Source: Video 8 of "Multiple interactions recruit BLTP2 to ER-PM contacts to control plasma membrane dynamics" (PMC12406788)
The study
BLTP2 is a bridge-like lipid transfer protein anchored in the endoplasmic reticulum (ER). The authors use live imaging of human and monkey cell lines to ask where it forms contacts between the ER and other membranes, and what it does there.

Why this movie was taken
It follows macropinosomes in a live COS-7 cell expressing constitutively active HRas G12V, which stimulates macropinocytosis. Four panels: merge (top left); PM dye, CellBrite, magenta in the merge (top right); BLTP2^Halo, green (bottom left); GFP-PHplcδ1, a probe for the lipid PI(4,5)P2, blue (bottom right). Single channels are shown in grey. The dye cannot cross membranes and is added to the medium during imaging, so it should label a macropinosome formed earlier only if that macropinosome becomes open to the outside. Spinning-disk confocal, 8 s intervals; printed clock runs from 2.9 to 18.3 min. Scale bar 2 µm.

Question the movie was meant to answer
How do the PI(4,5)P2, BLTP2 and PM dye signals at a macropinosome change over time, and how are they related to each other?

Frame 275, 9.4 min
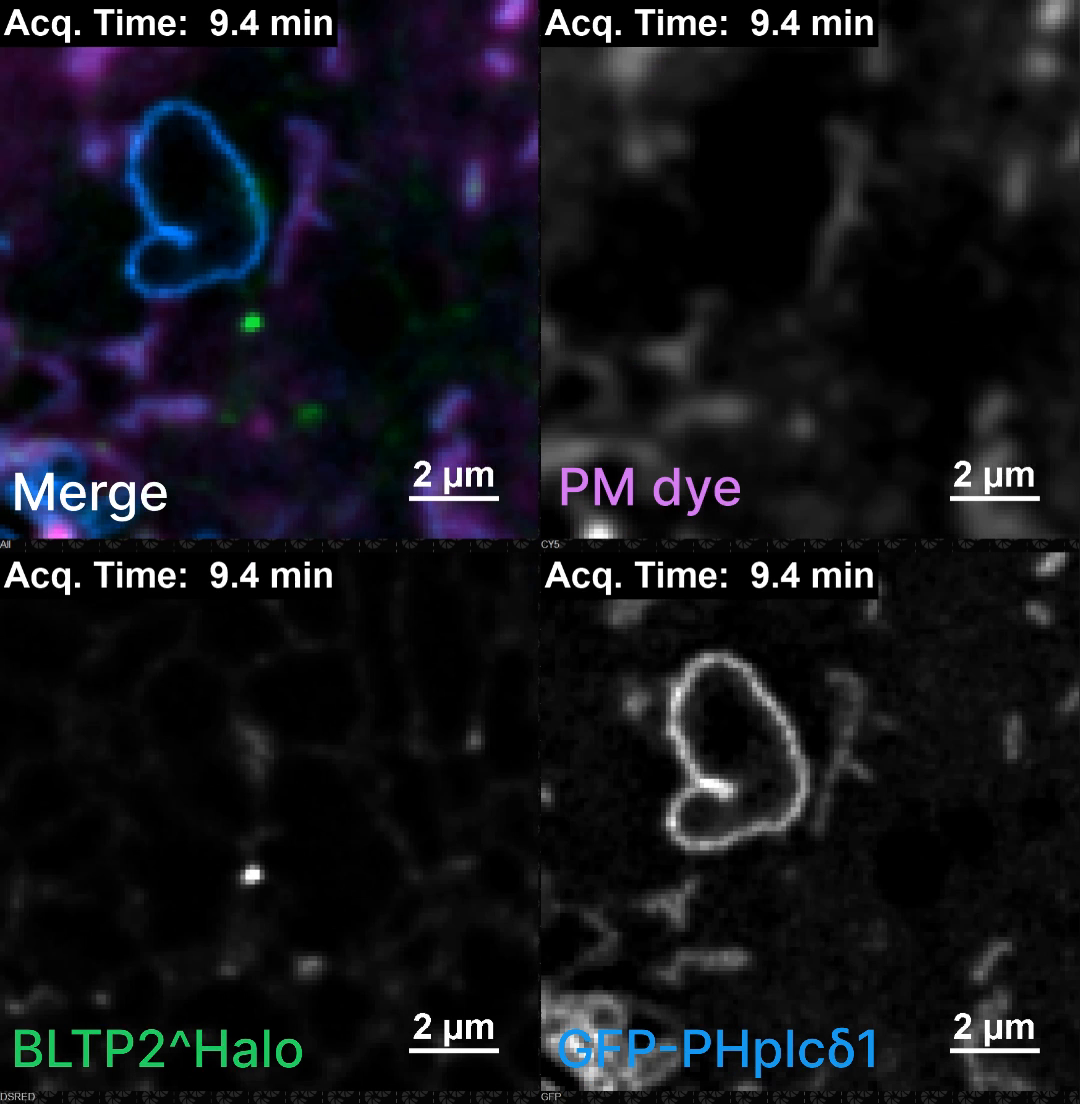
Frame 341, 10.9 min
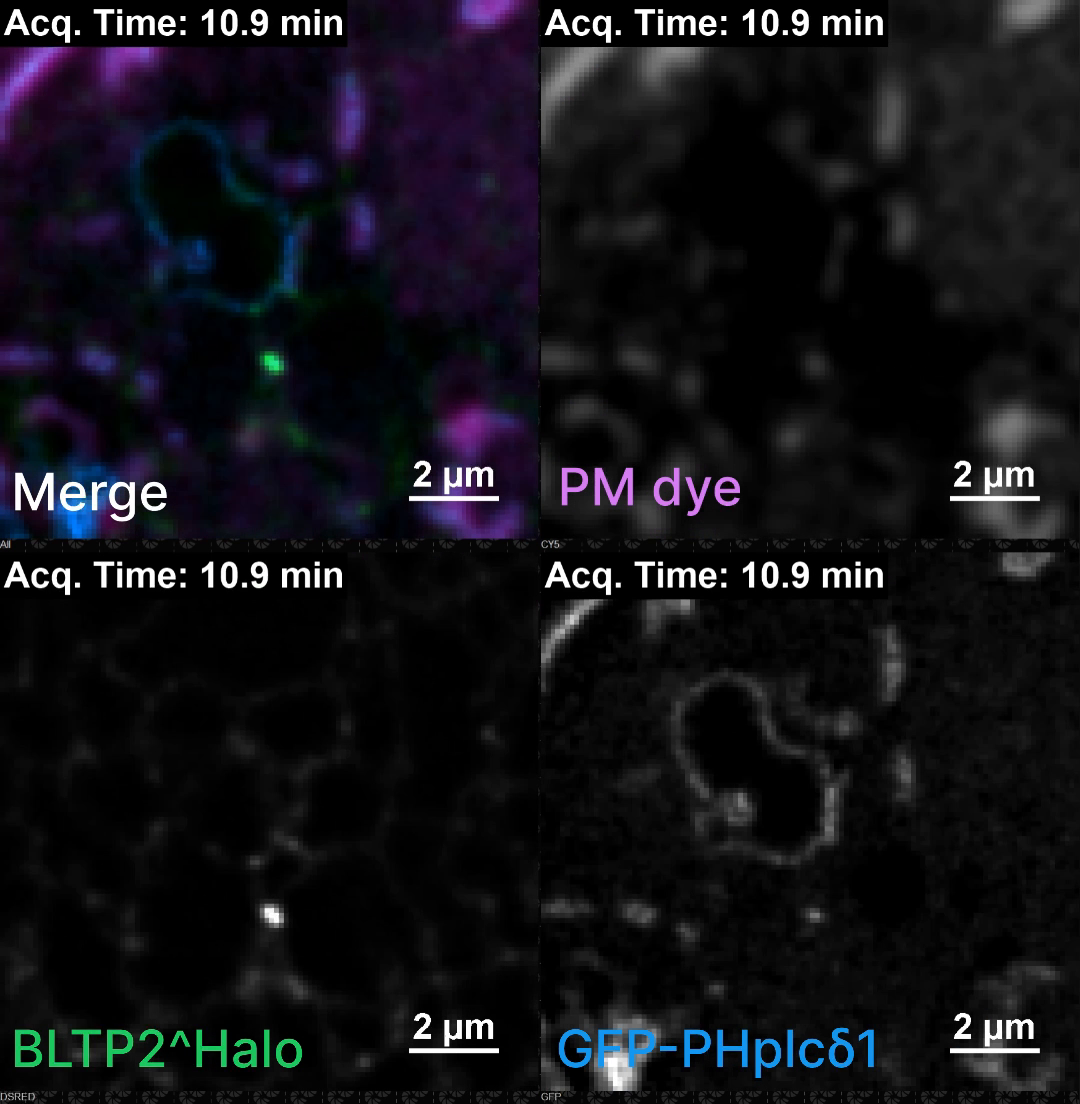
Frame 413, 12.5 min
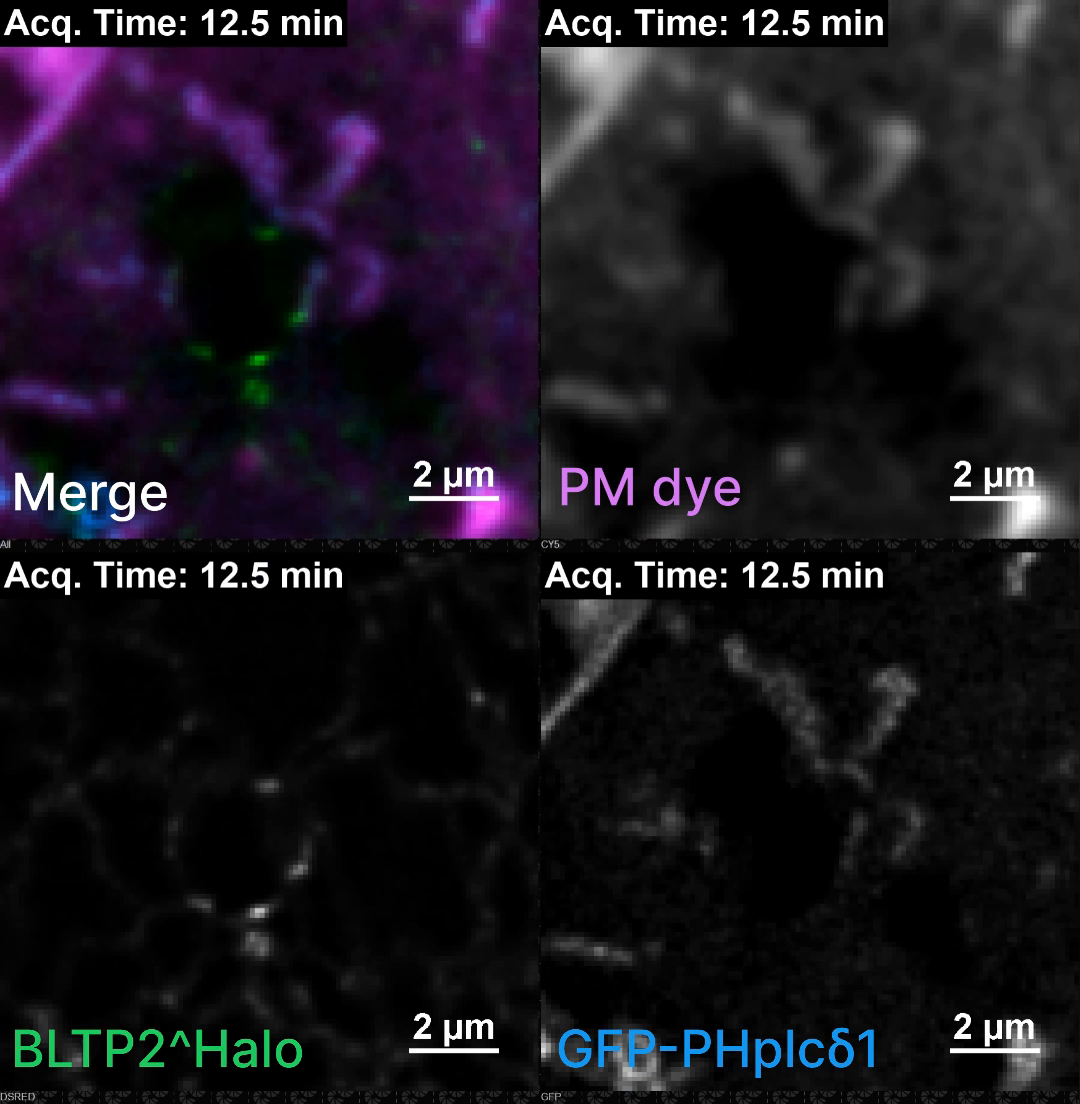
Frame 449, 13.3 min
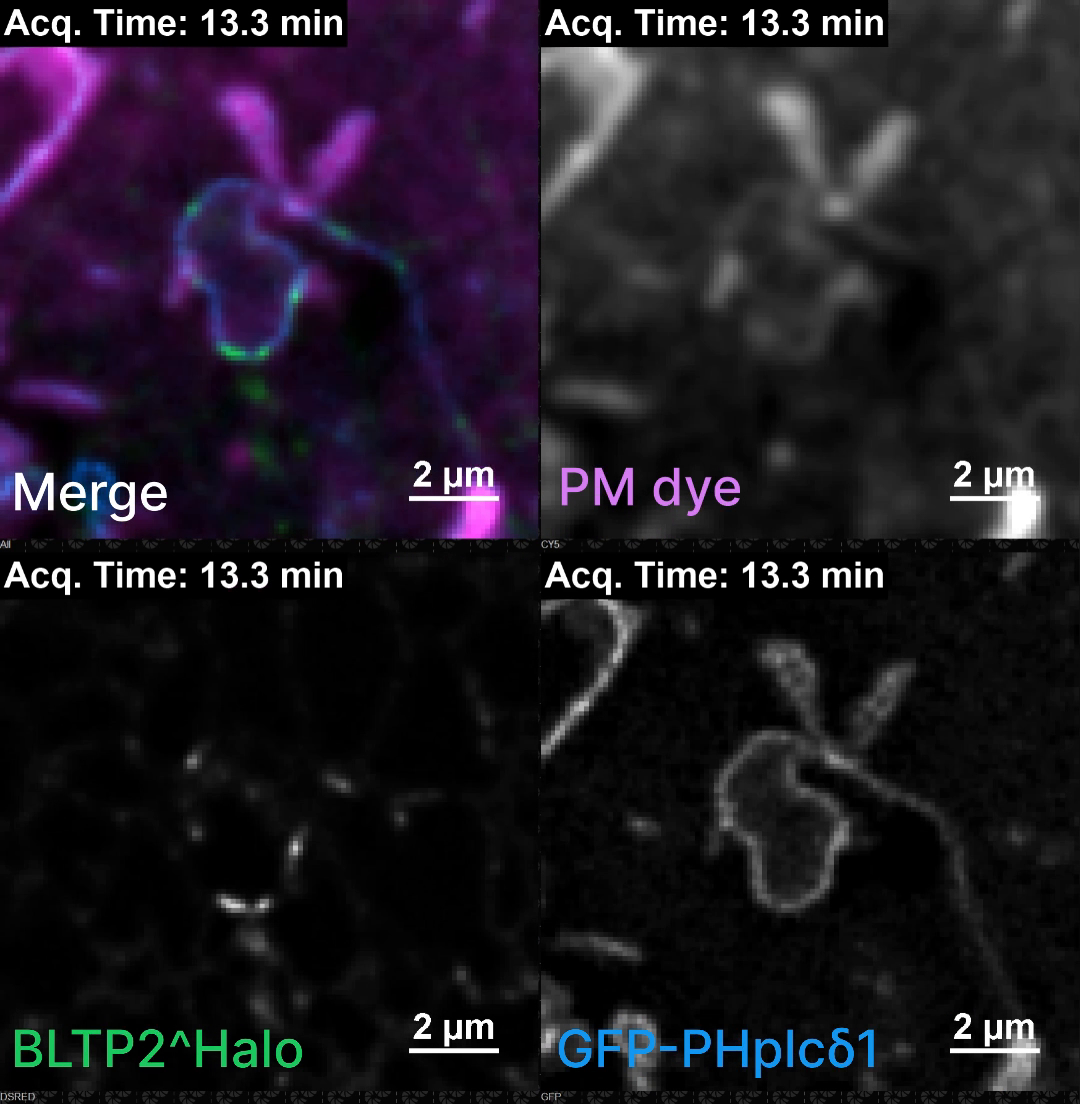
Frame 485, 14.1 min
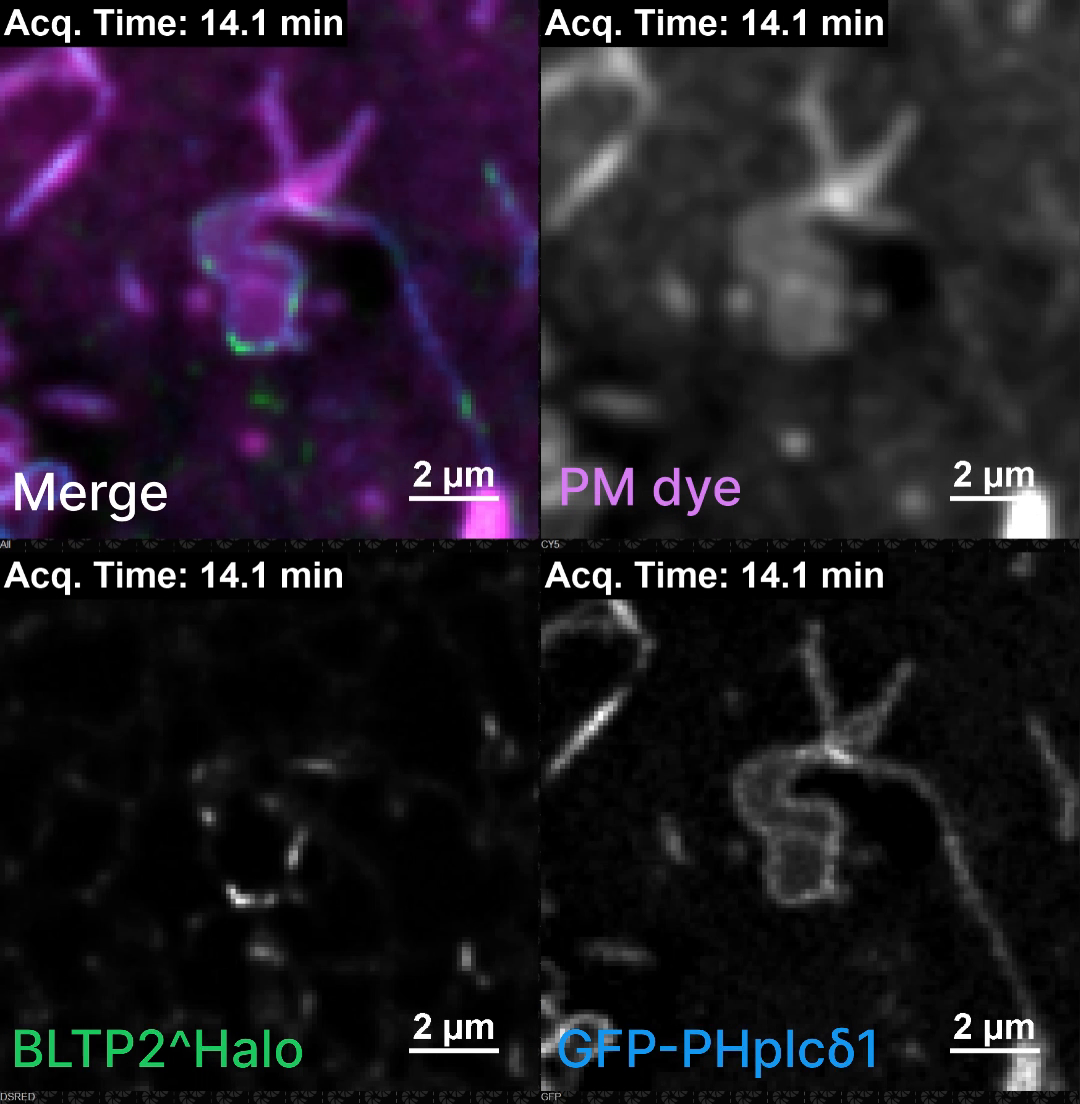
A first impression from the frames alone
BLTP2 patches assemble on a macropinosome that has lost PI(4,5)P2, before lipid return and dye entry. Frames: faint BLTP2 spots appear on the rim at about 10.9 min, after PHplcδ1 has dropped. Four or five patches are present at 12.2-12.5 min, when rim PHplcδ1 is undetectable. PHplcδ1 returns at about 12.9-13.0 min and dye by 13.0-13.5 min. While the rim was PI(4,5)P2-rich and dye-free (5-9.9 min) it had almost no BLTP2. Established: PHplcδ1 reports PI(4,5)P2 only above a detection threshold. Inference: another lipid such as PI4P, or a protein adaptor, marks this compartment as ready to fuse, and ER contact forms before plasma membrane identity returns. BLTP2 would then be an early step, not a consequence of PI(4,5)P2.

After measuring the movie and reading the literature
ER contacts appear before a vesicle visibly reopens
In one filmed event, and in one more set of published still images, patches of the lipid-transfer protein BLTP2 sat beside an engulfed vesicle before its surface-membrane lipid came back, but a third event shows the opposite order, and in the film only one or two of four patches were clear of neighbouring surface tubules.

A macropinosome that reopens to the cell surface should regain PI(4,5)P2 and admit a membrane-impermeant dye. The source paper argues that BLTP2, an ER-anchored lipid-transfer protein, gathers only then, probably because PI(4,5)P2 has returned.

Two limits come first. The only other movie able to test the order, Video 7, goes against the new reading: PHplcd1 jumps back first and BLTP2 follows several time points later. And no z-stack, PI4P probe or pore test exists for this event.

In Video 8 the order differs. The macropinosome had a strong PI(4,5)P2 rim and little BLTP2 for about five minutes; PI(4,5)P2 is thus not sufficient. From about 10.9 min, while PI(4,5)P2 falls from about a third of its peak, BLTP2 peaks on the rim exceed randomly shifted bands in 9 of 10 time points (frames 341-405), against 1 of 33 before. The rim is then at cytosol level for three time points, 12.4-12.7 min. PI(4,5)P2 returns at 12.9 min, dye at 12.9-13.0 min, and the strongest BLTP2 rise follows.

Several measurements weaken this. In the gap itself the rim count exceeds shifted bands at only 1 of 3 time points, where the rim position is interpolated, and total BLTP2 falls by more than half. Of four patches, the right-waist one lies on a dye-labelled surface tubule and the upper one beside another. The lower-pole patch is clean (PHplcd1 0-2, dye 0), the lower-left clean in signal but 0.4-0.6 um outside the estimated rim. A surface tubule tip had lain below the pole, and 20 of 61 off-rim BLTP2 spots also lack PHplcd1. A thin tubule touching the vesicle remains a serious rival.

Fig. 7D, a separate event, shows BLTP2 on a PI(4,5)P2-negative rim before PHplcd1 returns, and Fig. 7F prints this moment of Video 8. So 2 of 3 events with a PI(4,5)P2 probe show BLTP2 first, one of them by eye only. Video 5 cannot decide, although BLTP2 puncta cover an intact macropinosome well before collapse.

The best reading is a few early contacts, then amplification on opening. PI4P is a possible cue, since removing it strips BLTP2 from tubules more than removing PI(4,5)P2, but other data there show PI(4,5)P2 matters too. Cue and function are untested.

This is a modest challenge to the paper's stated sequence, limited to these events. No paper in five searches reports the order.

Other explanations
1. Early patches are ER contacts with thin PM tubules touching the macropinosome (about 35%). For: right-waist patch lies on a dye/PH-positive tubule; a BLTP2 dot with PHplcd1 and dye lay 1.1-1.3 um below the rim until frame 347 and fainter PH-negative spots persist there; 20 of 61 off-rim BLTP2 spots above 60 (2 of 15 above 100) lack PHplcd1, so PH-negativity does not place a patch on the macropinosome; clean patches lie 0.16-0.6 um outside the estimated rim. Against: the lower-pole patch follows the pole and joins the post-opening BLTP2 cap.
2. A pore is already open but PI(4,5)P2 and dye are held below detection (about 15%). For: dye is slow and weak. Against: once return starts, the rim refills in 1-2 time points. Not tested directly.
3. Local z change or bleaching hides the PH rim (about 5%). For: void looks larger at 405-419. Against: sharp outline, neighbours keep PH, recovery in 8-10 s.
4. Authors' order, PI(4,5)P2 return first (about 5% for the early patches here). For: Video 7, where PHplcd1 excess jumps 15 to 46 at frame 201 while rim BLTP2 stays 37-40 until it reaches 44 at 213 and 55 at 217. It probably does explain the larger late rise in Video 8.

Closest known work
Nearest, opened: PMC12406788 (the source): pictures the same event and a second one, with the same proteins, but states the opposite order; its Fig. 3 shows PI4P dependence on tubular endosomes. What is left as new is only the measured order in one event, against the paper's wording.
PMC11839039 (its preprint, opened in passages): same claims.
PMC12270902 (BLTP2 and PE at ER-PM contacts, opened by keyword): no match for macropinosomes, PI4P or PI(4,5)P2.
PMC8203412 (Rab10 tubules and macropinocytosis, search abstract only): related compartment; no BLTP2 in the abstract.
PMC10399989 (Nir2/Nir3 in ER near phagocytic cups, abstract only): ER lipid-transfer contacts at entry, not reopening.
Spangenberg et al. (Rab10 macropinosome recycling): known only as cited by the source; not opened.

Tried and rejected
First watershed of the rim leaked after 397 and was discarded. Thresholding the dark void over-grew at 405-419, so masks were interpolated there and patches measured directly. Backward tracking failed on the early kidney-shaped rim; ring filling replaced it. Video 7 tail maximum was unusable (constant about 186, probably printed text); only the body window is used, and that call crashed after its numbers printed. Dot tracking lost the dot in several frames, including 197-253. Video 6 was viewed but not measured.

